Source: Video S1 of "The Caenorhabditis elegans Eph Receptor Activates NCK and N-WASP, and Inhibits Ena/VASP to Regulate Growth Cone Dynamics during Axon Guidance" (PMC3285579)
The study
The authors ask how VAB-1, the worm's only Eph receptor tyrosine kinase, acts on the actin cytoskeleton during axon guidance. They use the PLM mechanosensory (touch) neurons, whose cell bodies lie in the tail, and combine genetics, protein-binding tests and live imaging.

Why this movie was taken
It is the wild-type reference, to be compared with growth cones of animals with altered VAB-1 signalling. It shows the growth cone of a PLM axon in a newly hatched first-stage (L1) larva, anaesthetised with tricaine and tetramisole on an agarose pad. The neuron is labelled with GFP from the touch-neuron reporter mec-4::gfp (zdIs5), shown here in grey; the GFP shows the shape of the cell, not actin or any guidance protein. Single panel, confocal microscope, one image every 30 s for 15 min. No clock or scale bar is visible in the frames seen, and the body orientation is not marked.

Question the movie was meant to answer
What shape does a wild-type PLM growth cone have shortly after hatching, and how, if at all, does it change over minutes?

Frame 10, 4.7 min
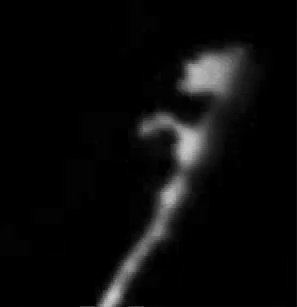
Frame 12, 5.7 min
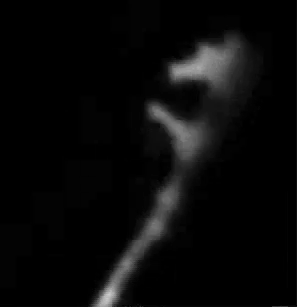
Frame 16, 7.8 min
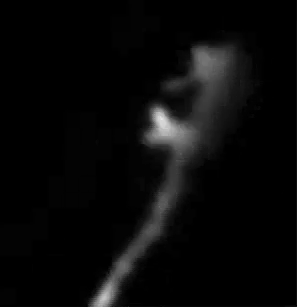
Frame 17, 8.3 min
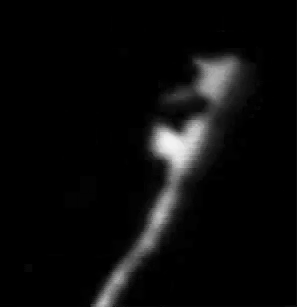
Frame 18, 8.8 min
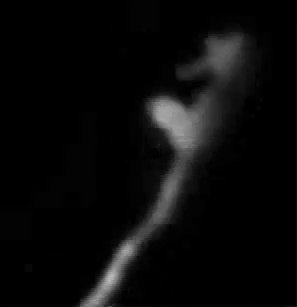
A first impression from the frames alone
The side arm travels rearward from the lobe into the branch web while the tip stays put, like a protrusion on a conveyor. Frames: the arm starts as a small point on the lobe's rear corner (4.7 min) and becomes a stout arm (5.2-5.7 min). It then sits progressively further behind the lobe front (7.2-8.8 min). A tapered remnant lies on the neck at 9.3 min, a triangle next to the branch at 10.3 min, and a short point on the web at 11.4-12.4 min, before it is lost. By eye, its lag behind the lobe front roughly doubles, while the tip keeps a near-constant distance from the shaft bend. Inference: a protrusion born at the front is carried back and merges with the older branch site, which also slips rearward. This would be retrograde movement of whole protrusions in a stalled growth cone with weak adhesion. The branch itself, and the bump lost after 0.0 min, could be older products of the same process. Alternatives are several unrelated protrusions taken for one, or a lobe advancing from a fixed arm while the shaft marks also move forward.

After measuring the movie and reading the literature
Side arm's root shifts back once, while fading
In one worm growth cone, the root of a finger-like protrusion shifted about 0.7 micrometres backward just as the protrusion faded and shrank, so images 30 s apart cannot tell whether it was carried back or collapsed and was replaced.

What this movie cannot settle comes first. It holds one arm on one growth cone, sampled every 30 s, with a GFP that fills the cell and no external landmark. Whether the protrusion seen after 9.3 min is the one seen before 8.8 min, and whether actin flow or weak adhesion is involved, is untested.

The sequence of shapes is real. An arm emerges from the rear corner of the terminal lobe at about 4.7 min, stands out until 8.8 min, is a nub at 9.3 min, a triangle at 9.8-10.9 min and a point on the branch web until 12.4 min. After registration on the shaft bend (frames 10-26), the tip stays 214 +/- 6 px from the bend.

Three measurements favour the first reader. The arm's root ends about 26 px, or 0.7 um by my scale from Fig. 7A, further back (slope -5.6 px/min [-8.0, -1.9]). Its lag behind the lobe front goes from 39 to 75 px. The older branch slips rearward too, -2.3 px/min [-3.9, -1.3].

Three speak against steady carriage. The root does not move at all from 5.2 to 8.8 min and then shifts within about a minute. That minute is when the arm has dimmed to about a quarter of the branch's brightness and shrunk to a nub; the triangle that follows is bright again. And the arm's outer point shows no significant drift, by a guided apex (-1.1 [-3.5, 0.6]) or an unguided edge peak (-2.1 [-4.8, 0.3]), although a slow drift is not excluded. Artificially displaced arms were recovered to within 2 px in 3 of 3 frames.

The plainest account is that the arm collapsed and either broadened at its foot or was replaced nearby, then was joined to the branch by a web. A brief rearward slip remains possible, at about 15-20%, and the matching slip of the branch keeps it open. A focus change could also produce part of the step.

Fig. 7A appears to show this growth cone, with the faint arm at 8 min and three points at 10 min. The paper reports growth and collapse of protrusions but, in what I read, no tracking. The nearest known result I opened is rearward movement and merging of lateral filopodia in cultured migrating cells; worm growth-cone filopodium turnover is also known. The mutant movie has no comparable arm in 20 of 20 frames, so there is no repeat.

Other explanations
1) True rearward carriage of the protrusion (first reader), possibly as a brief slip: for, root and branch both move rearward and root lag nearly doubles; against, no root motion for 4 min, one jump only, no significant motion of the outer point, and the arm is nearly gone at the jump. About 20%.
2) Change of focus or lobe outline: the lobe narrows and the arm leaves and re-enters focus, so the measured root jumps without the arm moving; for, arm brightness drops to a quarter; z-handling is not stated. About 15%.
3) Lobe advances from a fixed arm, or shaft bend itself creeps: tip-to-bend is constant overall, though f18-25 shows a forward tip drift of 3.6 px/min [0.6, 7.7]; common motion is not excluded without an external landmark. About 5%.
Image drift is real (up to 17-22 px in f17, f27) and was corrected within f10-26.

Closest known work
Nearest opened: PMC2910478 (passages): lateral filopodia in migrating cultured cells move along the lamellipodium or toward the cell body, merge and become actin arcs. Same: rearward motion and merging of protrusions. Different: cultured migrating cells with actin labels. Left as new if real: the same in a growth cone in a living worm, which this movie does not establish.
PMC3285579 (source, passages and figures opened): same movie; growth and collapse of protrusions, no tracking.
PMC2762468 (passages opened): C. elegans VD growth cones, filopodium initiation and retraction at 120 s intervals; no rearward carriage in the passages read.
PMC3823856 (passages opened): states that growth-cone peripheral actin undergoes retrograde flow; its own subject is forward translocation of docked mitochondria.
PMC4728134 (abstract passage opened): fly R7 growth cones, over 90% of filopodia fast and stochastic.
PMC3281045 (not opened; search snippet): retrograde actin flow in growth cones.

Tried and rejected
My first wording, that the outer point stays in one place, was too strong: its interval allows up to 3.5-4.8 px/min of rearward drift, and the apex search used hand-placed windows. I reran it with four window sizes and an unguided edge peak; both are non-significant, both lean rearward. I also first left out the significant whole-window root slopes, now reported. Automatic branch corners were unstable; replaced by the edge peak in a check, which supports a rearward slip of the branch. Raw kymograph mixes drift, lean and web. Contour complexity failed to separate the two movies (medians 3.16 and 2.97) and was dropped. Root at f16-17 (lobe) and f23-25 (web) was excluded by eye, a weakness of that series. The reader's idea that the bump lost after frame 1 is the same process is untestable here.

